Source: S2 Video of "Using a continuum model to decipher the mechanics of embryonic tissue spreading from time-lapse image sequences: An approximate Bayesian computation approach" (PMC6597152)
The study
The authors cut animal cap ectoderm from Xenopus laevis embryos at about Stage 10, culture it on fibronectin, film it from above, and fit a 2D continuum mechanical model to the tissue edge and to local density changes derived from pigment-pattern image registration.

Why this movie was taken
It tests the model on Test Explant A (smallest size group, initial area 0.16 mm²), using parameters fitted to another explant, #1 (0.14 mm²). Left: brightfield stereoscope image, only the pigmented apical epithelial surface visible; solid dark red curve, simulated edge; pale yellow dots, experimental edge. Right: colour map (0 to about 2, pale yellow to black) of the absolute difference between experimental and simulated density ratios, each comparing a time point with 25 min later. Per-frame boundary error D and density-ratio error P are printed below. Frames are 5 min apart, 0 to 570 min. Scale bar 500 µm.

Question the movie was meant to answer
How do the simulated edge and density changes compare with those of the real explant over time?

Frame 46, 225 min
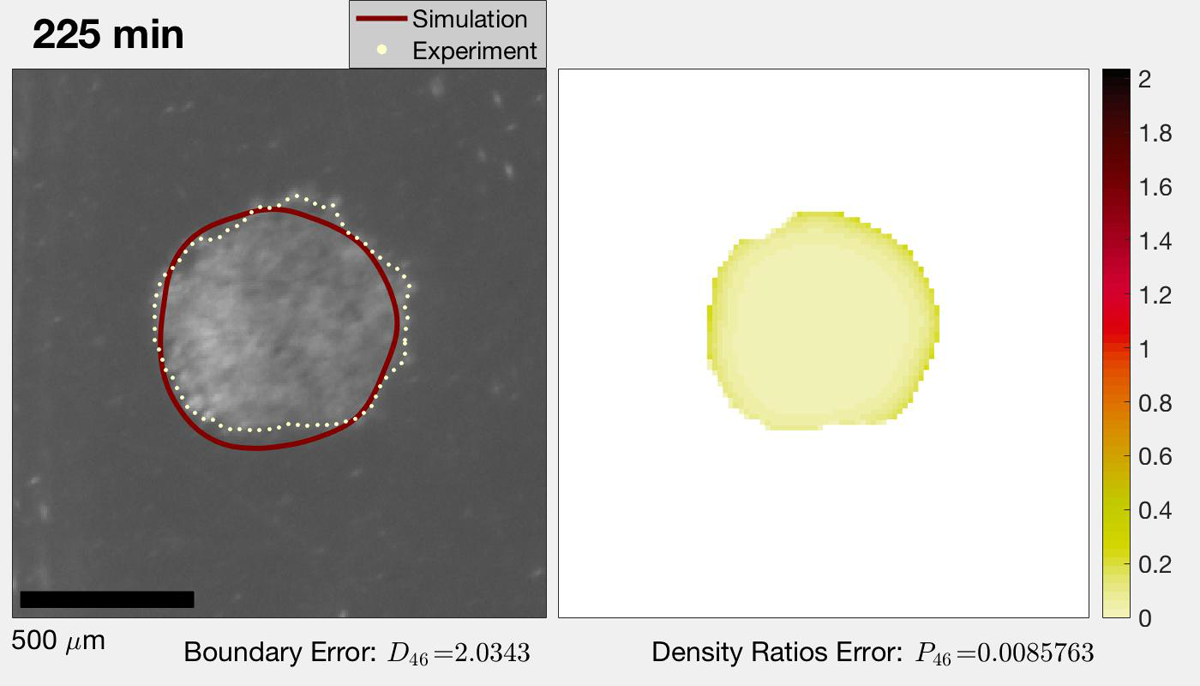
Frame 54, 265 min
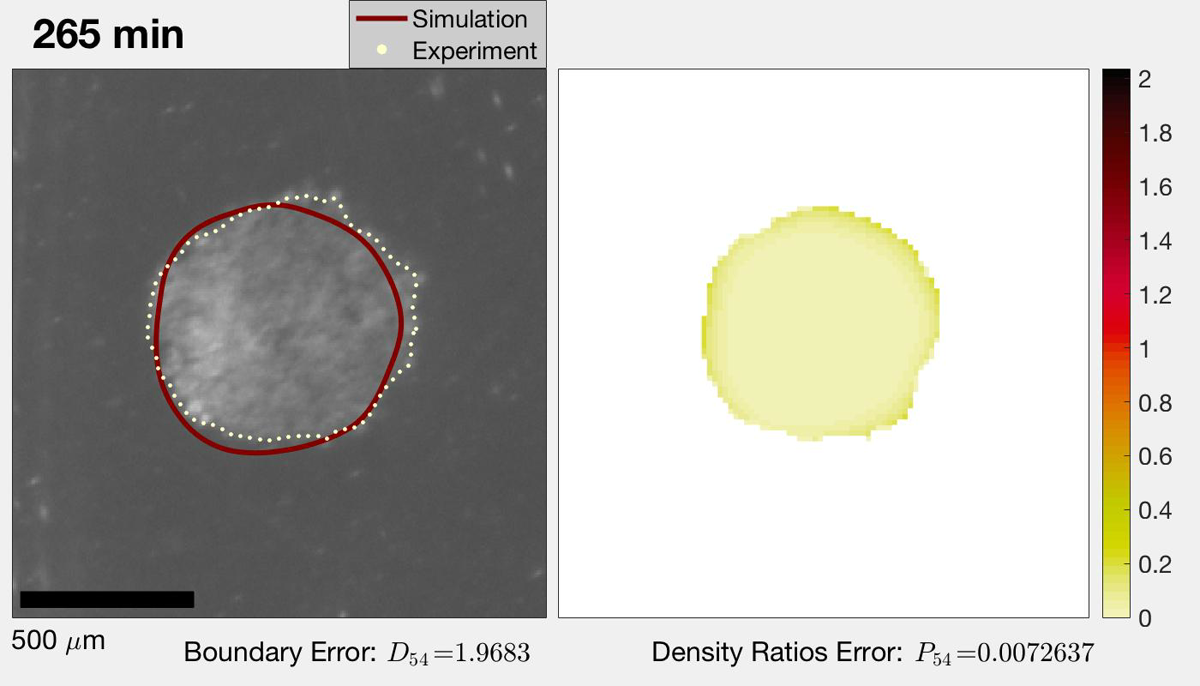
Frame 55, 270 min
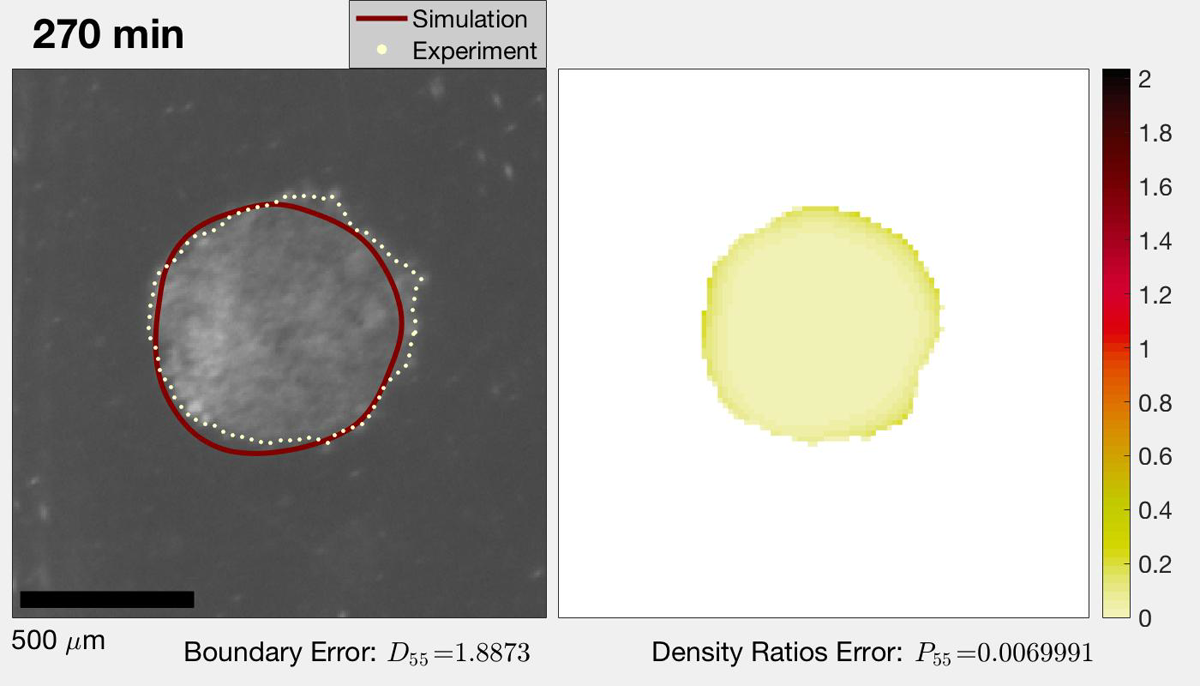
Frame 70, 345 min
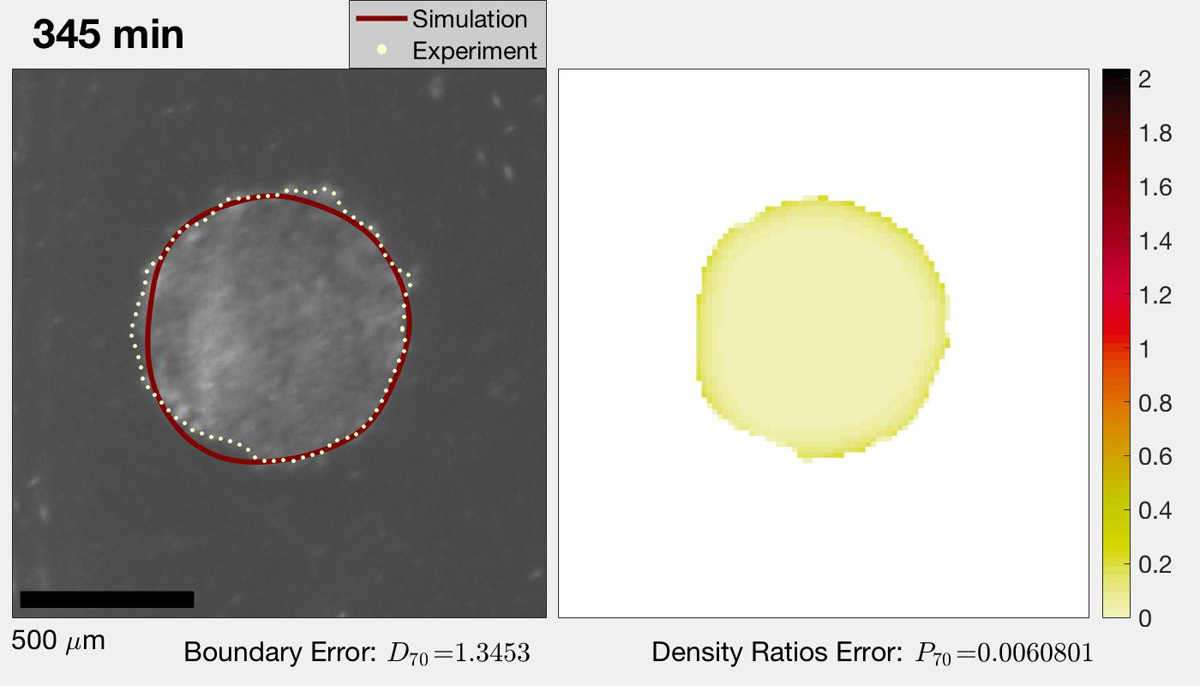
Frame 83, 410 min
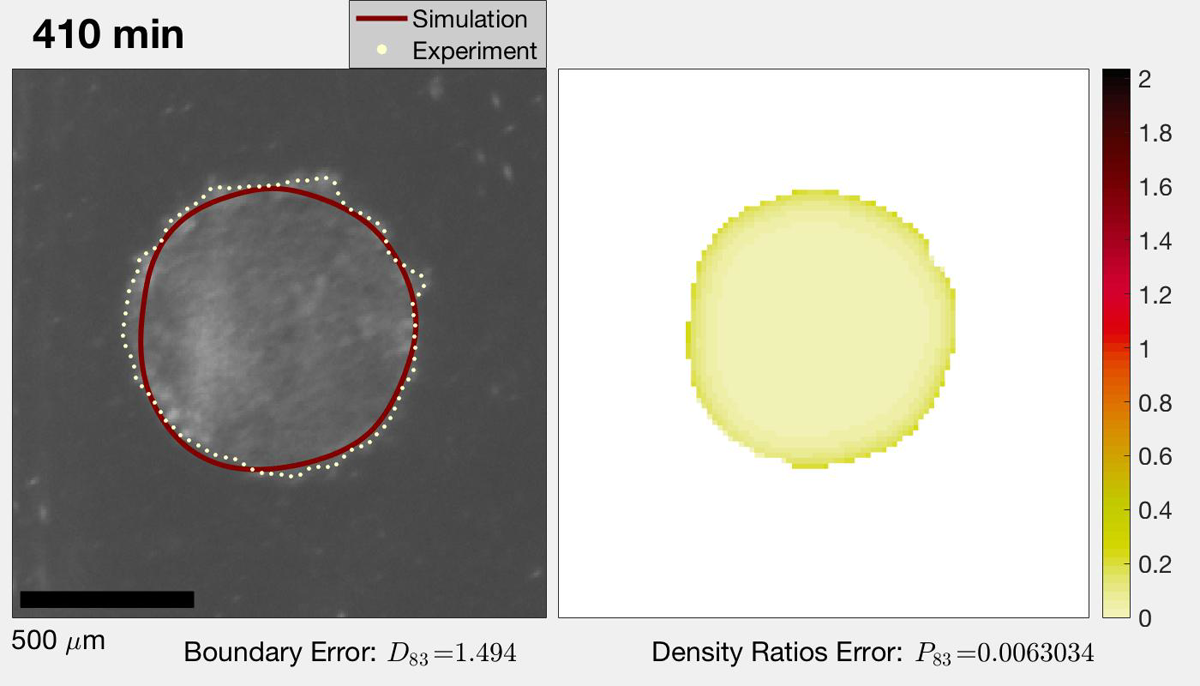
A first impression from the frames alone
Spreading slows, then speeds up again while the fixed-parameter simulation keeps slowing. Seen: radial speed is about 0.6 µm/min in the first 75 min, falls to 0.35-0.4 until 285 min, then rises to about 0.5; the simulation falls below 0.3, and tissue leads it on most sides from about 410 min. Inference: traction, tissue stiffness or active intercalation changes with time, for example on a developmental clock, or the tissue relaxes stress. Constant parameters from another explant would miss a second active phase.

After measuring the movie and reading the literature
Frog skin explant edges slow, then speed up
The edge of a small piece of frog embryo skin spreading on fibronectin slows after about 75 minutes and speeds up again after about 4 to 5 hours, which a simulation with fixed settings does not follow; the interior of the sheet clearly does the same in only three of six explants, and the cause is untested.

What came out against the claim first. Explant A's interior does not speed up as a whole: the west half expands at 16.8±3.9 %/h before and 17.1±2.8 after, and only the east half rises. Two of the five other explants, #8 and B, show no robust interior rise. Alignment by developmental stage, traction and temperature cannot be tested from these films.

What is seen. A freshly cut animal cap flattens onto fibronectin. In A the edge moves at 0.64 µm/min, falls to 0.34-0.40 until 285 min, then reaches 0.47-0.51. A fixed-threshold retrace keeps the upturn. The simulation does not keep slowing, as the first reader wrote; it holds 0.32 µm/min to 480 min and slows only at the end, probably when the model's growth cap acts (Eq 6; inference).

A local accident complicates A. At 285-290 min the east margin snaps inward by about 50 µm over a still background, most simply a loss of adhesion under tension. A's interior rise begins with this snap, on that side, so re-stretching is its likelier explanation. The edge upturn stands without the eastern sectors, breaking at 255 min (CI 246-269), before the snap.

Does it repeat? A later, faster edge slope is fitted in 5 of 5 other explants, but D and #8 contain one-frame edge jumps, leaving 3 of 5 (#1, B, C). An edge-free test, pigment texture in a fixed central region, rises clearly in #1 (6.3 to 17.7 %/h), C (3.8 to 10.2) and D (7.1 to 10.2), not in #8, and not robustly in B. The tracker recovers known expansions within 0.6 %/h. Explant #1's own best-fit simulation misses its upturn, so constant parameters, not just borrowed ones, fail there.

Five of six films share brightness steps at the same frames and were almost certainly filmed together; rough synchrony among them cannot separate a clock from room conditions. C, without the steps, also re-accelerates inside. Scattered breaks, 240-490 min, speak against one strict clock.

What was known. Fig 1C of the source paper already plots these areas, with visible upward bends, but the text uses one slope per explant and does not discuss two phases; it proposes time-varying parameters as future work. Snapping back is known in related explants (PMC11360141). No paper stating the slow-then-faster course was found in a limited search.

Verdict: the edge course is real. A matching interior change holds for 3 of 6 explants. Whether traction, stiffness, intercalation or temperature changes is untested.

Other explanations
1. Local snap and re-stretch in A (tension released, margin re-spreads). For: interior rise starts with the snap and is confined to the east half. Against: west, north-west and south edges speed up too, and the break without the east is at 255 min, before it. About 60% for A's interior rise, 15% for its edge upturn. No one-frame edge drop like it in #1 or C.

2. Edge-tracing artefact. For: stated error below 5 px; jumps in #8 (7.3% at 180 min, 5.0% at 390, 5.2% at 535) and D (4.4% at 525) without interior change. Against in A: retrace. About 7% for A's upturn, above 50% for the late edge upturns of D and #8.

3. Shared session condition (light, temperature). For: A, #1, B, D and #8 share brightness steps at frames 55, 61/62 and 83/84, so they were almost certainly filmed together; C lacks them. The step at 270 min is not the trigger for #1 (break 240, CI 231-250) and C lacks it. A's break excluding the east (CI 246-269) precedes it only just. Slow temperature drift cannot be tested here. About 20%.

4. Geometry: at constant radial rate, area growth rises with size. Against: radius rate itself rises. Below 5% for A.

5. Model limit: the simulation's late slowing (535 min in A; 505 in #1, B and #8) fits the cap that stops surface growth when added mass reaches half the initial mass (Eq 6). Inference, about 80%; it explains the gap after about 500 min only.

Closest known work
Nearest: PMC6597152, the source (opened). Same explants, area curves printed and bending upward; differs in summarizing by single slopes and constant parameters. Left as new: the explicit edge rates, the edge-free interior rates (3 of 6 explants), the snap in A, and the shared brightness steps.
PMC11360141 (opened by passages): Xenopus mesendoderm explants, rate in low calcium highest in the first hour, radial intercalation raises speed, explants that 'snap back' excluded. Same early-fast course and slippage; different tissue, no later speed-up in the passages read. So the snap is a known kind of event.
PMC4002435 (opened by passages): temperature and Xenopus gastrulation mechanics, F-actin contractions in animal caps slower in the cold. Bears on the temperature rival; no spreading rate over time.
PMC4865533 (abstract only, not opened): radial intercalation in amphibian epiboly; candidate mechanism only.
Searches in checks covered open PubMed Central titles and abstracts only; older epiboly papers untested.

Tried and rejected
- My first version held that A's second phase involves its whole interior. Rejected: the west half shows no rise.
- Counting B as an interior repeat: dropped; in a fixed region it ends at 7.3±1.2 (lag 25 min) or 6.9±1.3 %/h (lag 15 min), as in its slow phase.
- 'Up to fourfold' re-acceleration: dropped; it compared single extreme windows. Window means give 1.4-2.8 times.
- D and #8 late edge breaks (475, 490 min) not counted as clean repeats, because of edge jumps.
- Lighting step at frame 55 as trigger: not supported.
- Stage drift at the snap: rejected.
- Texture-tracker bias by lighting or size: rejected by synthetic expansion.
- Cannot be run here: alignment by developmental stage (exact stages not given), traction or recoil, refitting halves of the series, temperature log, the other 53 of 59 explants.
- A first break-point script failed and was rerun.

